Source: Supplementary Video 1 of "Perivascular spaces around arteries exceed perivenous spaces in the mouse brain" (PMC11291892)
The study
The authors image the cortex of living, anaesthetised C57BL/6J mice (16 weeks old, both sexes) through a 3 mm cranial window over the right middle cerebral artery, dura left intact. They measure the fluid-filled spaces around arteries and veins, using 70 kDa FITC-dextran infused into the cerebrospinal fluid and 70 kDa Texas Red-dextran injected into the blood.

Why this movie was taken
It is cited in the methods, where the authors explain how they assign vessels as arteries or veins from their movement and morphology. It is a single greyscale view of bright, branching and crossing vessels. The caption gives no details: the brightness is probably the dextran in the blood, but neither the channel nor the microscope mode (two-photon, or camera-based light microscopy used for orientation) is stated. Vessels are not labelled. Scale bar 50 µm; no clock is printed and the frame interval is not given.

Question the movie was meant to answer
Can individual brain surface vessels be identified as arteries or veins from how they look and behave over time?

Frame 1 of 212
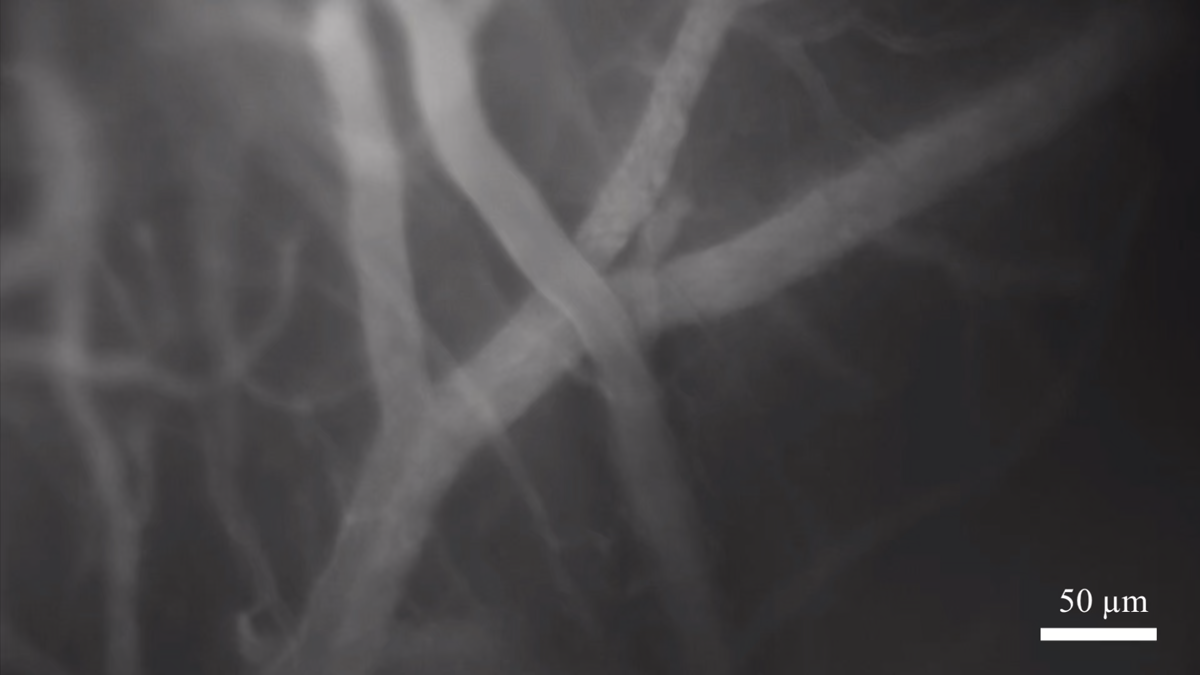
The pial vessels on the cortical surface feed and drain the brain tissue beneath. Arteries, wrapped in circumferential smooth muscle, carry fast, pulsing blood to branches that dive into the cortex. Thin-walled veins collect slower blood from converging tributaries. Both run beside fluid-filled perivascular spaces, so the study must know which vessel each space belongs to. The movie tests whether wall motion, flow and form can separate the two types.

The vessels are filled and apparently intact, their lumens bright probably because dextran labels the plasma and is retained in it. One smooth, sharply edged vessel, roughly 25–30 µm wide, crosses over a broader trunk without visibly joining it. Its even lumen could mean red cells moving too fast to resolve, which makes it my provisional artery; in mouse cortex, pial arteries commonly pass over veins. The trunk beneath looks mottled, as does the vessel meeting it near the crossing, consistent with unlabelled red cells or their aggregates moving slowly enough to be seen. Another vessel merges with the trunk farther along, so this network is probably venous, although a single frame cannot show whether its branches converge or diverge with flow. Finer vessels lie around them, many out of focus. Pulsation and flow direction remain to be seen.

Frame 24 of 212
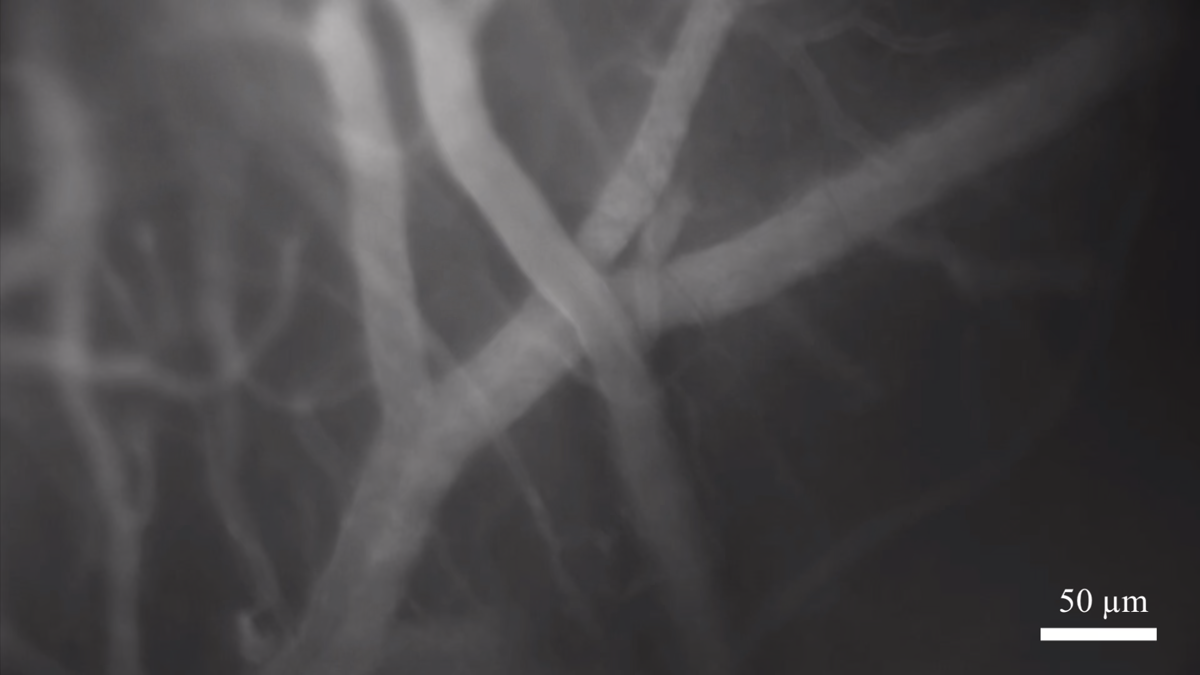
The provisional artery sways from side to side while the presumed veins nearly hold still. Upstream of the crossing its two edges move together, back and forth over about 1.9 µm, whereas the neighbouring vessels shift by roughly 0.3–1 µm. A curved artery filling with each heartbeat would probably rock like this, so the movement supports the label. Its width varies by only about 1%, no more than its neighbours', so the wall is displaced more than it is stretched. In other mice, heartbeat widening is 1–4% of diameter [PMC7308311], close to the limit here.

Blood keeps moving through the mottled vessel that meets the trunk near the crossing: its pale and dark patches are completely replaced from one picture to the next within a fixed outline, as unlabelled red cells carried through labelled plasma would do. Each picture is held for three frames, too sparse to follow a patch, so flow direction and venous convergence stay open. Smoothness is weaker evidence than I suggested, because the other vessel merging with the trunk looks just as even as the artery.

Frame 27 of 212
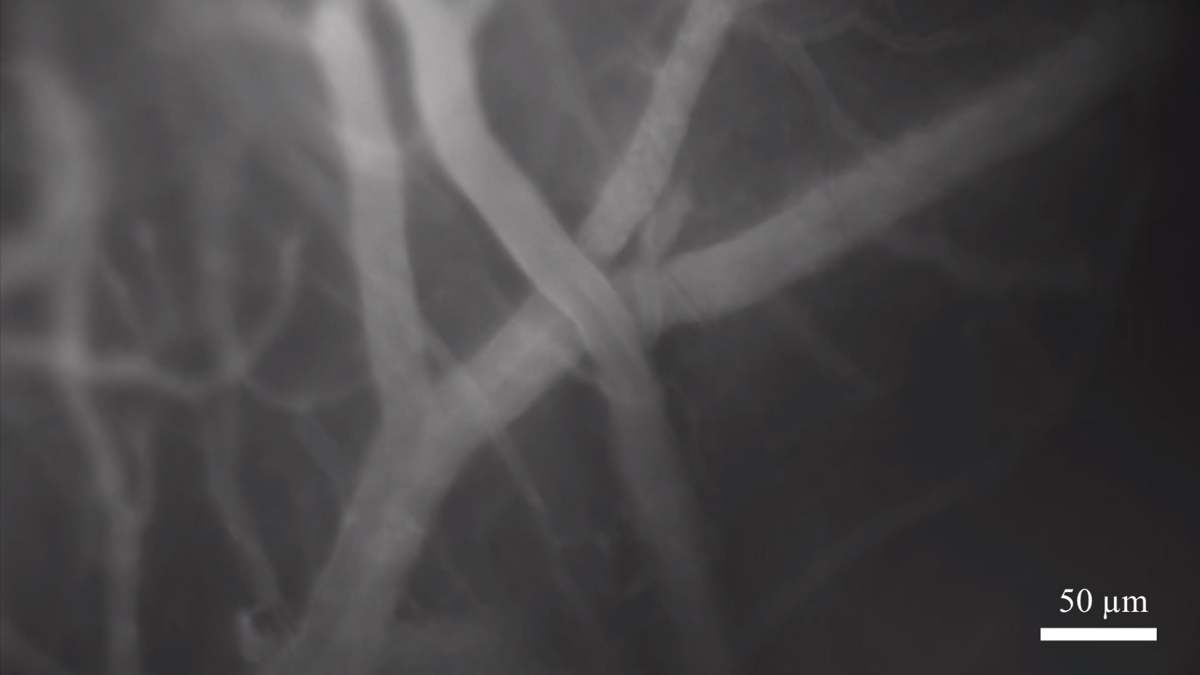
The provisional artery swings sideways by about 2 µm in a single step, almost a tenth of its own width, while the trunk moves only about 0.2 µm, the joining vessel up to 0.4 µm and the mottled vessel 0.7 µm. Both artery edges shift the same way, so the vessel is displaced bodily and does not dilate. Its own pulse rocking a curved segment is the likeliest cause, since breathing should move the neighbours as far; one swing cannot show a rhythm.

Where the artery crosses the trunk, the bright line along its edge softens and faint lengthwise streaks stand out. The sideways slide changes how light from the two vessels overlaps, which may be enough, though streams of red cells and plasma in the artery could contribute.

In the mottled vessel coarse patches give way to a finer grain, as passing red cells would produce. The artery label now rests on movement as well as on layout, but flow direction is still unread.

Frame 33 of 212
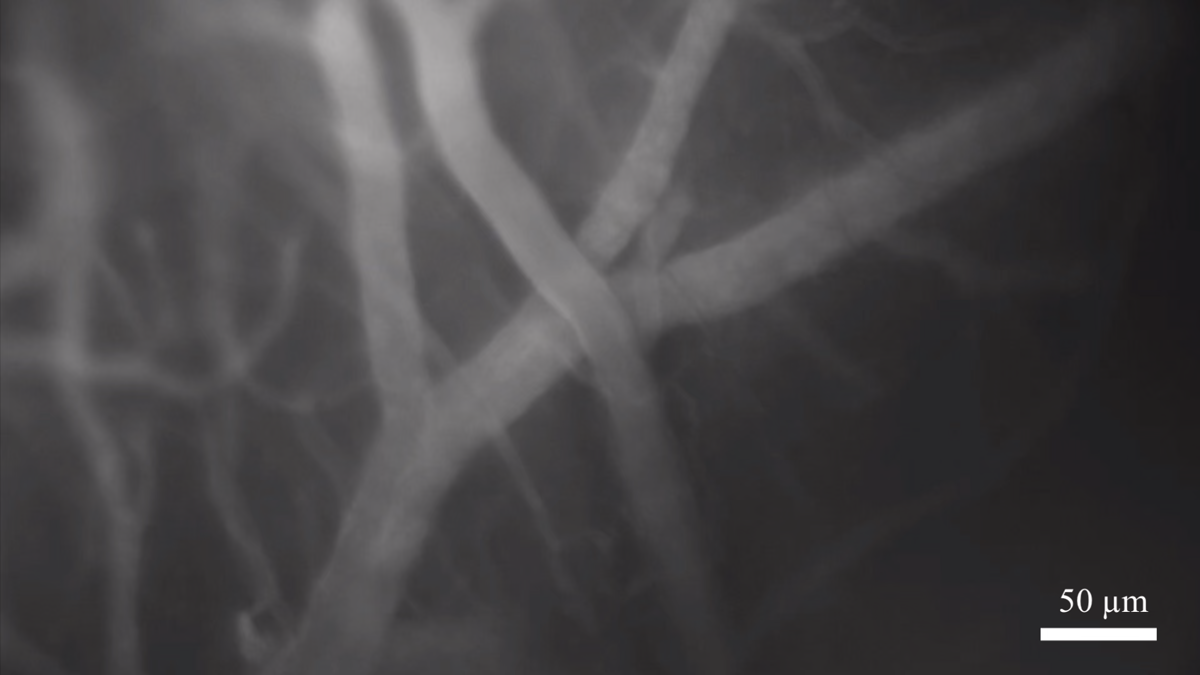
The provisional artery stays at one side of its swing and then snaps back by about 2 µm, while the other vessels shift by only 0.2–0.5 µm. The return after the earlier swing makes this a back-and-forth motion of the artery itself, probably driven by its pulse, and argues against a shift of the whole cortex. Its width hardly changes.

At the crossing, the lengthwise streaks persist while the artery is displaced and are gone after it swings back, when the bright line along its edge is clear again. Their timing fits changing overlap between artery and trunk better than the red-cell streams I suggested, although two states cannot prove it.

A thin vessel overlying the trunk near its junction darkens on the trunk and brightens just beyond it. In so narrow a vessel, red cells and plasma gaps passing through would shift bright and dark stretches along it; a focus change is possible but not needed.

In the mottled vessel the fine grain gives way to coarser patches, consistent with fresh red cells arriving.

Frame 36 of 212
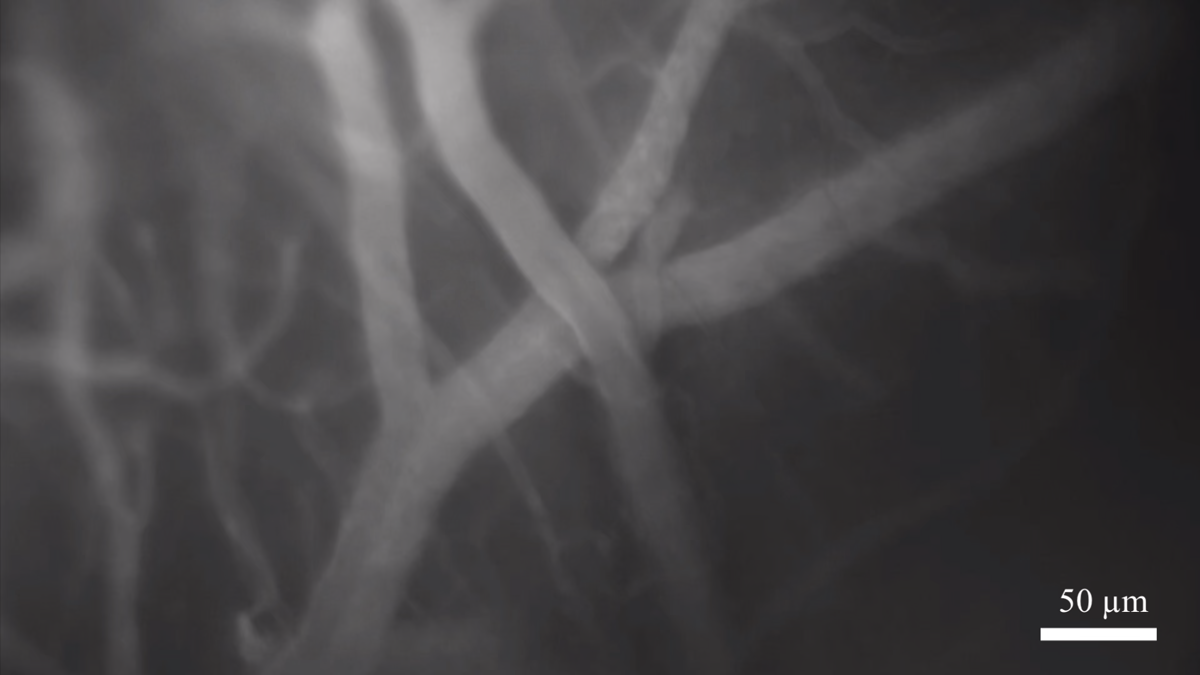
The provisional artery is nearly quiet here, moving only about 0.4 µm, no more than its neighbours, yet the crossing still changes. Faint lengthwise streaks return and a second bright line appears along the artery's far edge. Because the upstream wall has hardly moved, sideways sway alone cannot explain the streaks; small shifts at the crossing itself, or streams of red cells and plasma within the artery, remain possible. Its width stays about the same.

The thin vessel overlying the trunk brightens again. Red cells and plasma passing through such a narrow vessel would make it brighten and fade, as would a slight change of focus, and this one step cannot separate them.

In the mottled vessel, coarse patches break into fine bright grain within an unchanged outline, as a new set of red cells in labelled plasma would look. The oblique bands in the vessel joining the trunk could be passing blood or overlapping fine vessels. Flow direction, and therefore venous convergence, remains unread.

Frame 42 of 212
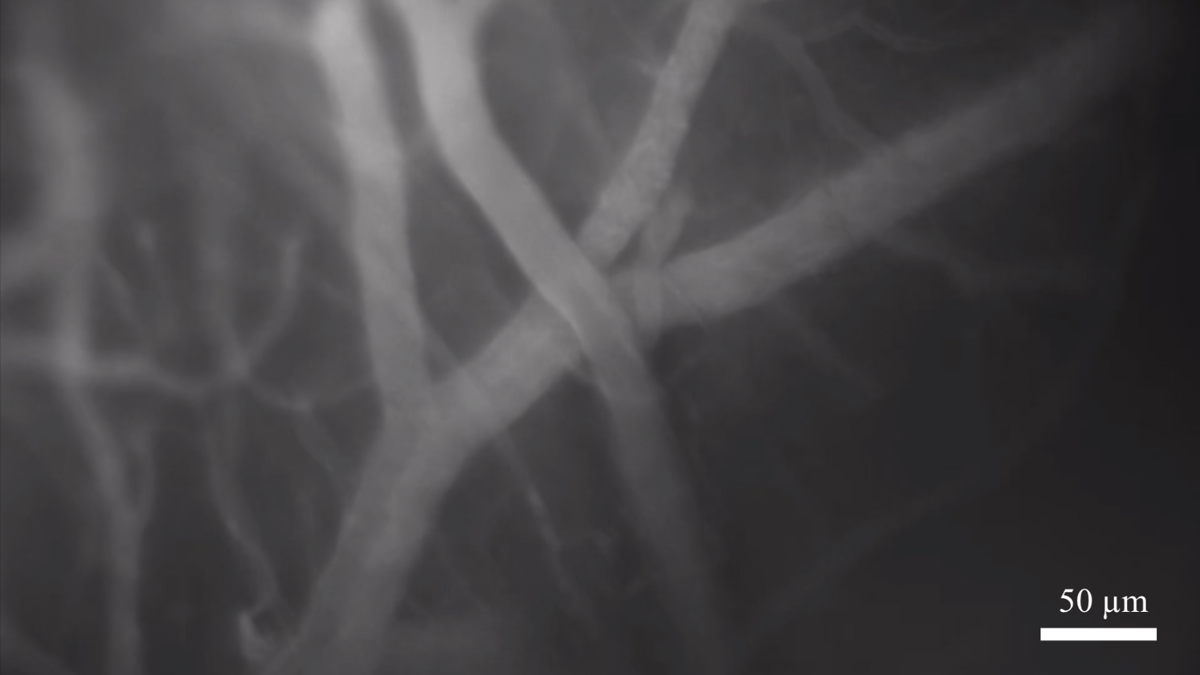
The provisional artery leans steadily to one side, about 1 µm in two equal steps, reaching its furthest excursion so far. The mottled vessel and trunk shift by 0.4 µm or less, and the vessel joining the trunk by up to 0.7 µm, so the nearest tissue may be dragged along. Several steps in the same direction show that the swings are not a simple alternation from picture to picture; without a frame interval I cannot match them to heartbeat or breathing.

The streaks at the crossing persist during this lean. They were lost earlier when the artery was also on this side, so its position alone does not decide whether they show, and streaming blood could contribute.

In the mottled vessel, darker patches emerge and then give way to a finer, lower-contrast texture, and the trunk's texture changes as well, as continued red-cell passage would produce. The artery's width shows no clear change beyond that of its neighbours, and no patch can be tracked to give flow direction.

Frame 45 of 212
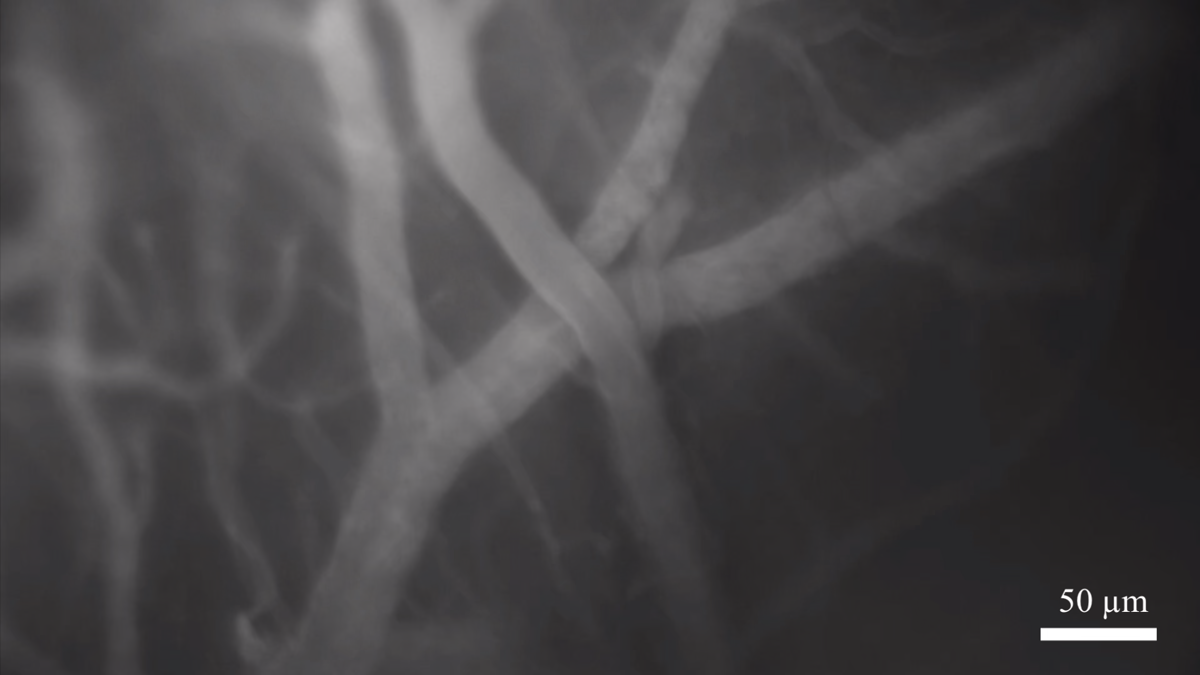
The provisional artery lurches back across its whole range, about 3 µm or an eighth of its diameter in one step. Both edges move together, so the vessel is thrown sideways and does not widen. The vessel joining the trunk follows by about 1 µm, the mottled vessel by 0.6 µm and the trunk by only 0.2 µm. Movement that is greatest in the artery and fades with distance points to the artery as its source, probably a pulse straightening or bending its curve and tugging the tissue beside it. This is the clearest behavioural sign yet that it is an artery.

At the crossing the lengthwise streaks have largely faded, although a bright line remains along one edge. They have now been present and absent at either side of the swing, so they remain unexplained.

The mottled vessel goes from fine grain to broader pale and dark patches within an unchanged outline, as red cells rearranging in labelled plasma would produce, while the artery's lumen stays even. Flow direction is still unreadable.

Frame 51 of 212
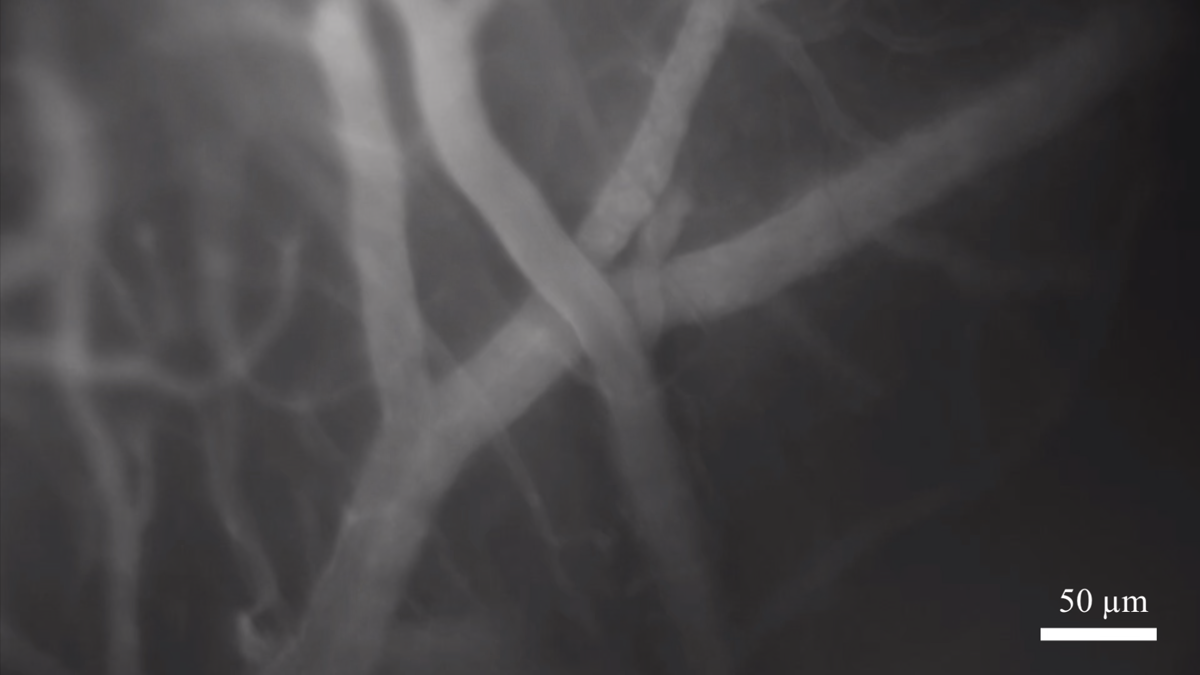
The provisional artery rebounds about 2 µm and then eases back by 0.8 µm, while the mottled vessel and the trunk stay within about 0.2 µm. Its swings keep going as theirs stay small, which strengthens the behavioural case that this vessel alone carries a strong pulse.

Blood keeps passing through the presumed veins. In the mottled vessel near the crossing, broad clumps and finer grain replace one another within a fixed outline. A pale patch shows in the trunk beside the artery, at much the same place in successive pictures. Some of its light is constant there, so overlap with the artery probably supplies it, with passing red cells making it flicker; each picture is held for three frames, so its apparent steadiness says nothing about stalled flow.

The oblique band across the vessel joining the trunk also recurs in place, which favours an overlapping fine vessel. The artery's width changes no more than its neighbours', and flow direction remains unread.

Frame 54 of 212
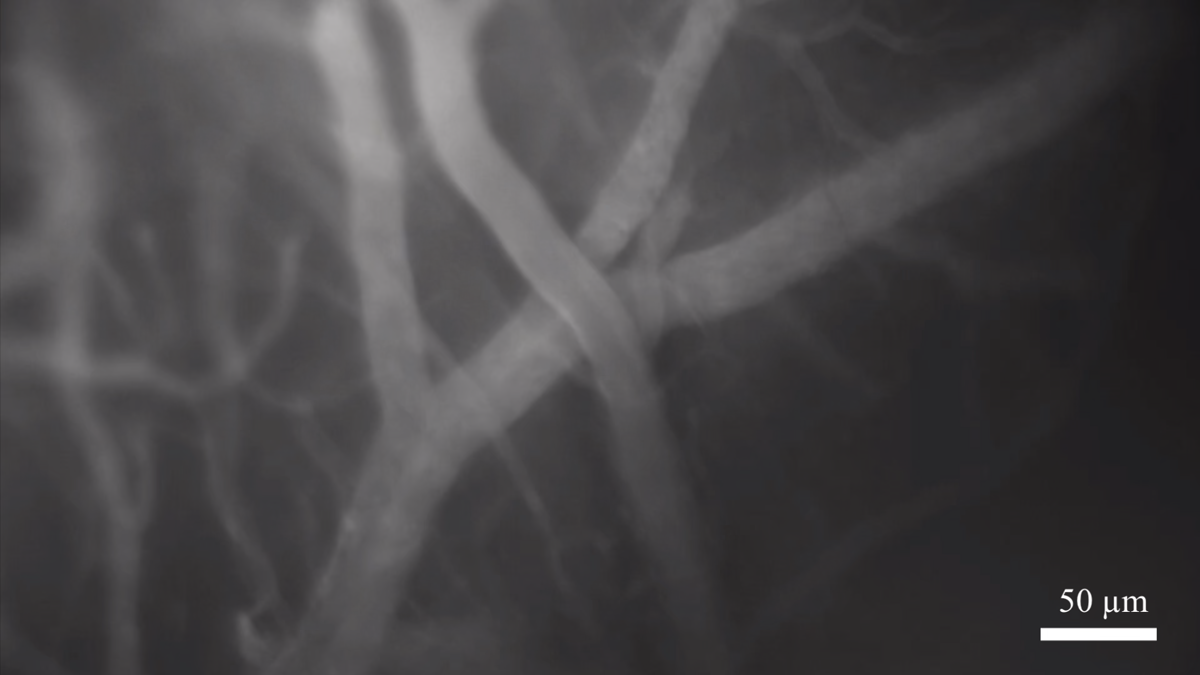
Blood rearranges in every presumed vein between one picture and the next, as fast-moving red cells would make it do. The interval holds only two different pictures, so the stillness followed by a joint change is how the movie is played, and it is not a tissue event. In the mottled vessel coarse patches give way to finer grain; in the trunk the pale patch beside the provisional artery breaks up, and the oblique band across the joining vessel softens into a broader bright zone.

The artery moves only about 0.5 µm, close to the 0.1–0.4 µm of its neighbours, and keeps its width. Its large swings are therefore intermittent at this sampling, as they would be if pictures catch a heartbeat at different phases, though that is a guess without a clock. The bright line along its edge at the crossing shows clearly. Flow direction remains unread.

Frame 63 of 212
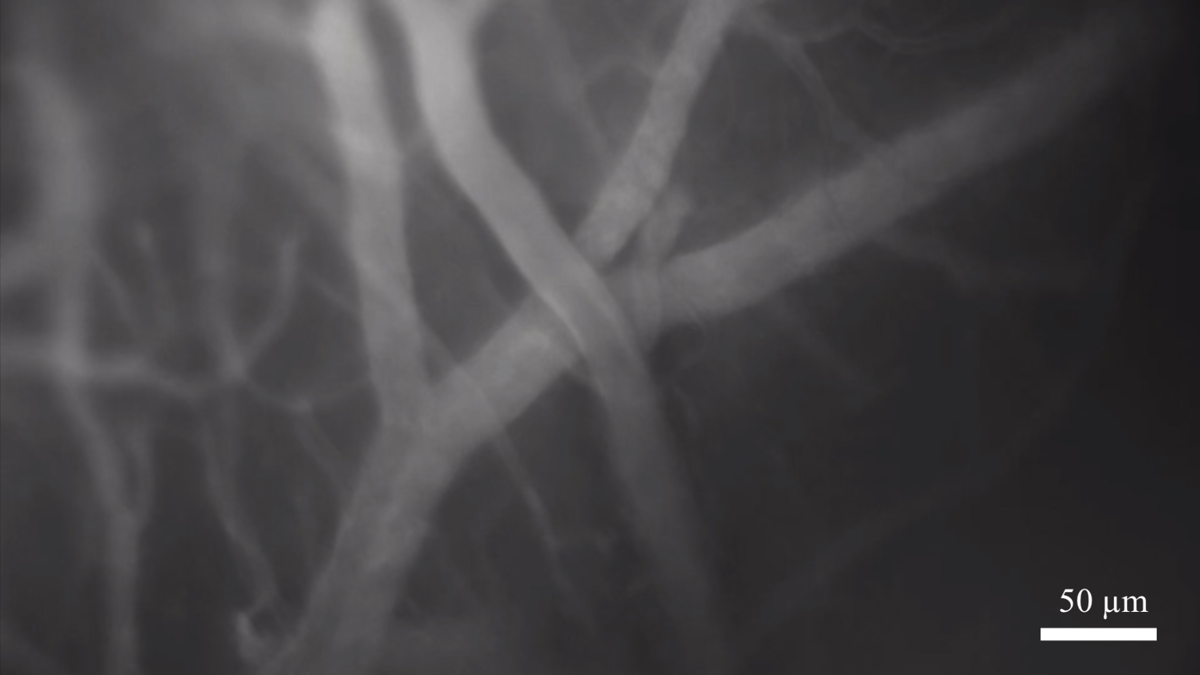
The cortex itself shifts a little here, in addition to the artery's own motion. The mottled vessel, the trunk and the vessel joining it all move by about 0.6–1.0 µm at the end of the interval, whereas the upstream artery, after an early swing of 0.9 µm, stays almost still in the view and so moves relative to them. Breathing or the heartbeat could move the tissue in this way, and this shared movement is smaller than the artery's largest swings.

The trunk's pale patch beside the artery fades and is back in about the same place by the end. Constant overlap with the artery plus changing red-cell texture explains that, although a recurrent slow-flow pocket remains possible.

In the mottled vessel, small bright specks, oblique pale bars and then broader patches succeed one another within a steady outline, consistent with red cells being replaced as they pass through labelled plasma. Their direction cannot be read, so venous convergence remains unproven.

